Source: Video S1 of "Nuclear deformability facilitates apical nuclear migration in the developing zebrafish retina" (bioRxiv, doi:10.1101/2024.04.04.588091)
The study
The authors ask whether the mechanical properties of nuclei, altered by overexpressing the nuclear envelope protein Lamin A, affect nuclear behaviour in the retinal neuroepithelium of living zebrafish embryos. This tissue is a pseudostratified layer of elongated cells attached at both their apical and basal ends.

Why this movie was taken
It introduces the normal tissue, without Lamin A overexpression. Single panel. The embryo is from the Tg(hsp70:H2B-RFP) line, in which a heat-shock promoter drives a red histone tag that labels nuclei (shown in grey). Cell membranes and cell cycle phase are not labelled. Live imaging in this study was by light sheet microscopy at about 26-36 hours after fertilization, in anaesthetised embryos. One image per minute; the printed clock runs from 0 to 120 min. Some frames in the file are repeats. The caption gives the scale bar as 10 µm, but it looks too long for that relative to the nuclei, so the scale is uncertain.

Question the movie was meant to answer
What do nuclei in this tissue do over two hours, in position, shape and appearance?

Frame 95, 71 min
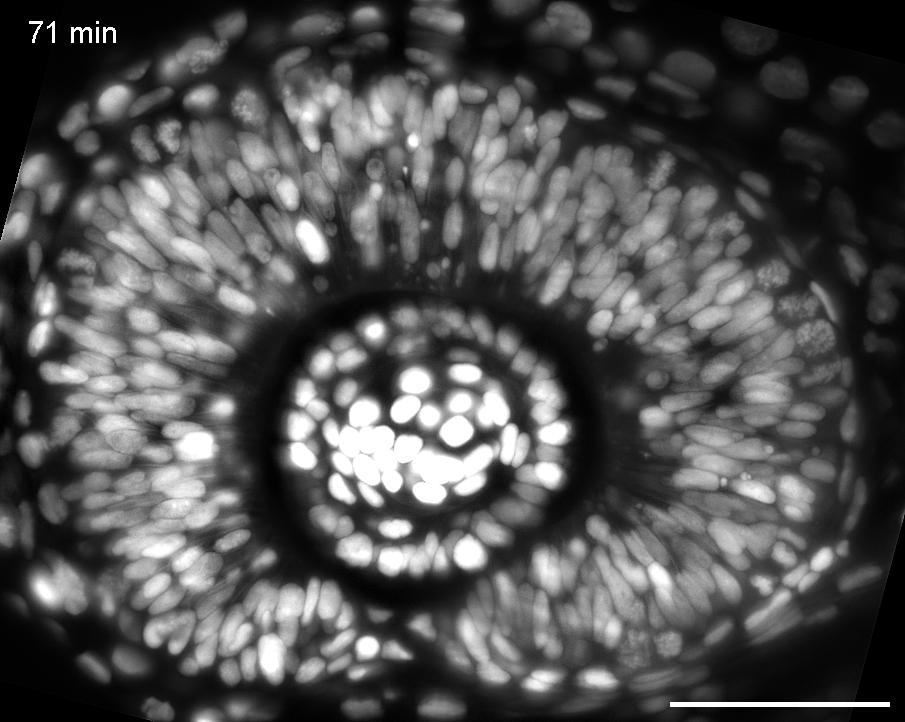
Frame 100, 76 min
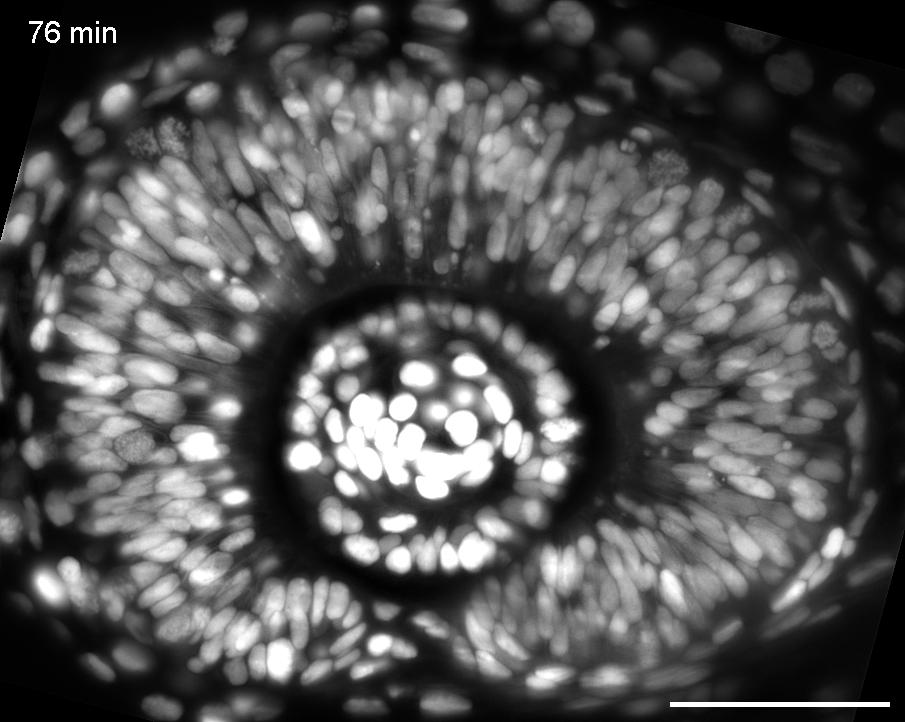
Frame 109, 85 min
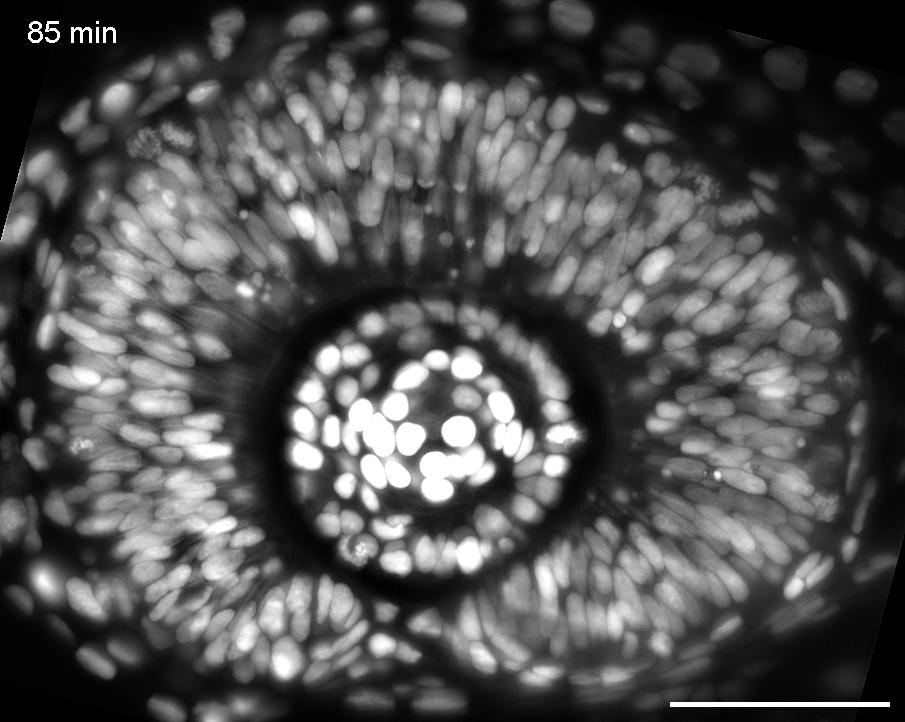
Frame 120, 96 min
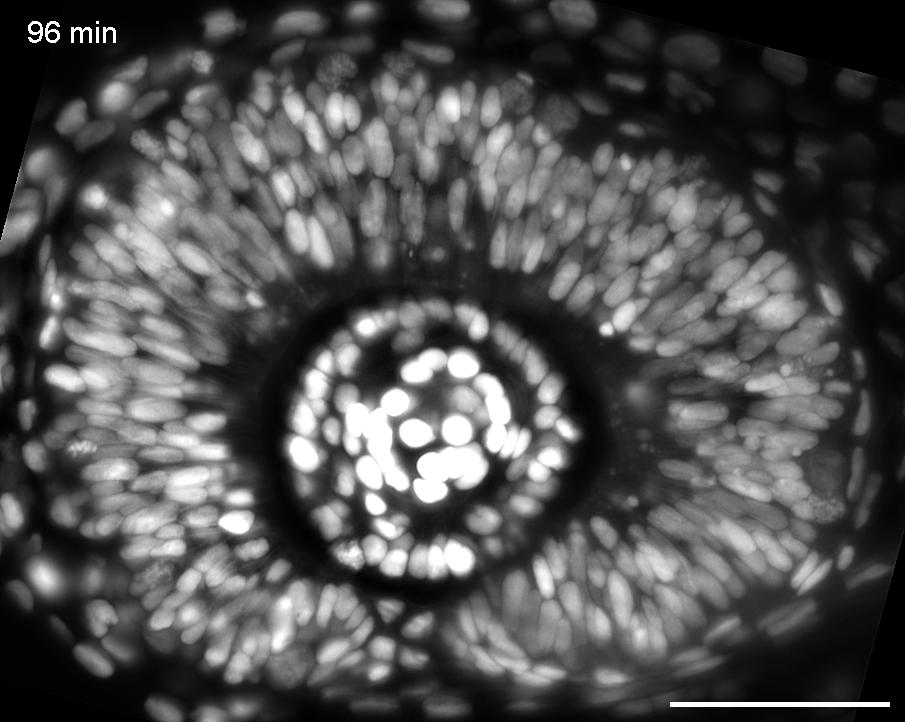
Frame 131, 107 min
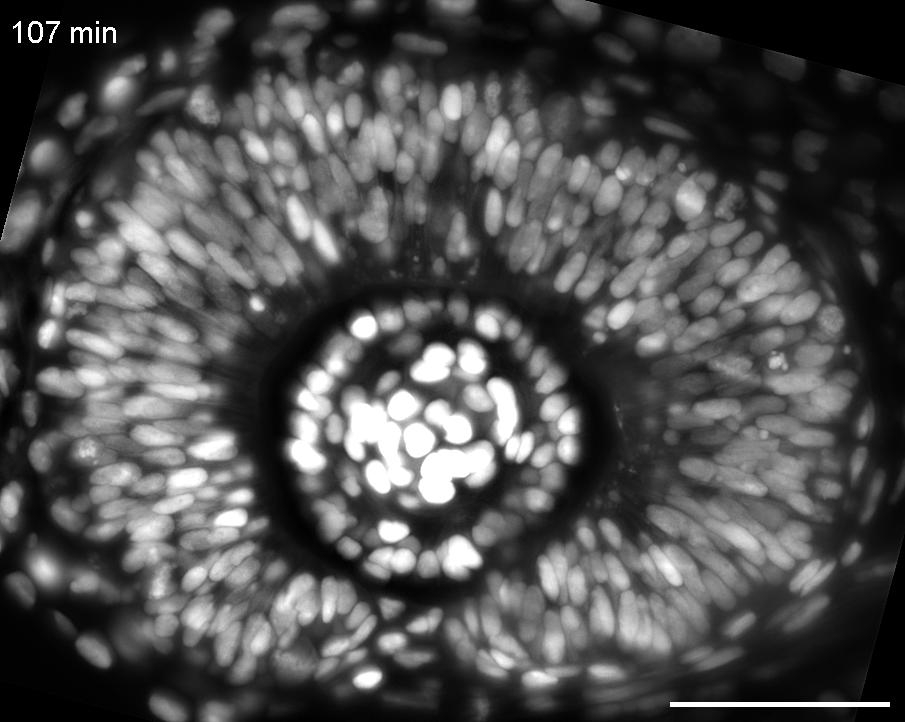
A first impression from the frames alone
A progenitor condenses before reaching the surface, moves apically, keeps a tapering body and then waits long for anaphase. Chromatin is speckled below the surface at 76 min, clumped by 77-78 min and about 7-8 µm nearer the surface by 81 min. The dim histone signal outlines a tapering rather than round cell body, and sister sets appear only at 109 min, about 28 minutes after arrival. Confinement that limits rounding delays mitosis in cultured cells, so a late arrival or poor rounding in a crowded epithelium may have slowed spindle assembly. One cell cannot establish a link, and identity during 78-79 min is only probable.

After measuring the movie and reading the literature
Chromosomes condense below the surface, then move up
In normal fish retina, the chromosomes of one cell appear to condense several micrometres below the tissue surface, reach the surface region within about five minutes, and separate about half an hour after condensing, slower than three neighbours that could be timed.

What could not be tested comes first. The movie is one plane with a histone label, so it cannot prove that the deep and surface chromosomes belong to one cell, show when the envelope breaks, or measure rounding. Too few cells can be timed to test whether depth slows mitosis, and the few that can go against it.

Progenitors of the zebrafish retina normally bring nuclei to the apical surface in G2 and divide there. In one cell on the lower left flank the chromatin is speckled at 76 min and coarsely clumped at 77, about 50-57 pixels below the local surface. It then steps outward each minute, 36 pixels by 81 min, and settles near the surface. Drift is too small to explain this. If the printed bar is 50 µm, the step is about 8 µm. A clear trip of this kind was seen in 1 of 5 mitoses with a readable onset.

A plate is present by 86-90 min and two sets part along the surface at 109 min, 31-32 min after clumping. Three clear comparisons took 19-22 min, so the cell was slower than 3 of 3. Against calling it exceptional, an overlapping pair of mitoses might be a single one of 42 min, and the published mean for complete mitosis in this tissue is 29 min.

The explanation offered is not supported. The outline is near round at 88 min, and the later tapering shapes are interphase nuclei that outlast the division. About half of the additional time falls after the plate has formed. Cell E condensed 49 pixels below the fitted line and took about 19 min; cell S stayed deep and showed an anaphase-like set after about 24-25 min, though its daughters are uncertain. Neither suggests that depth causes delay.

The source paper covers part of this. About 8% of fixed control mitoses lie more than 5 µm from the surface, and arrival to envelope breakdown and to rounding are timed. Condensation to anaphase was not found in the passages read or Figs 2, 5 and S2; Figs 3 and 4 were not opened because the call limit was reached. The nearest known work, in the fly wing disc, has apical movement during mitotic rounding and places zebrafish movement in G2. What remains new is a single probable fish case. It is best read as a late traveller in a normal population; the cause of its movement and its duration is untested.

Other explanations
1. Late arrival or poor rounding delayed spindle assembly (first reader): about 0.08. For: slower than 3 of 3 clear neighbours; chromosomes scattered at 87-89 min. Against: no sound evidence of a tapered body; outline near round at 88 min; a plate is present by 86-90 min and about half of the excess over cell A comes afterwards (plate about 17 v. 11 min, pre-plate 13 v. 7); E and S do not show depth giving a delay.
2. Two different cells, the deep one leaving the optical section at 79 min: about 0.12. For: sharp loss of chromatin area at 79 min. Against: continuous steps, no deep clump left. This would refute the finding and is not excluded.
3. Light or heat-shock stress, or a chromosome error, lengthening mitosis: about 0.1, overlapping the leading account. For: apoptotic fragments in the movie. Against: the division looks complete.
4. Drift or splice: under 0.02 (neighbours stay put).

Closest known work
Nearest opened: PMC7342018 (passages): in Drosophila wing disc, directed apical movement coincides with mitotic rounding and denser packing places mitoses deeper; it states that in zebrafish neuroepithelia the movement occurs in G2, before rounding. What is left as new: 1 zebrafish retinal cell that appears to finish the trip with condensed chromosomes.
PMC3814721 (passages): same tissue, about 30 hpf; control mitosis mean 29 min, seen only at the apical membrane; no subapical onset.
PMC2791877 (passages): zebrafish retina, persistent apical movement measured up to plate formation, not condensation, so late movement in early mitosis is not excluded.
PMC5356445 (passages): non-apical divisions in zebrafish spinal cord, hindbrain and telencephalon, citing retinal cases; those divide away from the surface.
PMC7063569 (abstract only): rounding and faithful division under confinement in cultured cells.

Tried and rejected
Candidate cells at other places that did not match the times. Dim basal shapes as the cell body: rejected, they persist as interphase nuclei. Automatic tracking alone: failed in several frames. Cells B and C as duration controls: identity unclear, but B may be longer than the test cell. Depth as the cause of slow mitosis: cells E and S go against it.

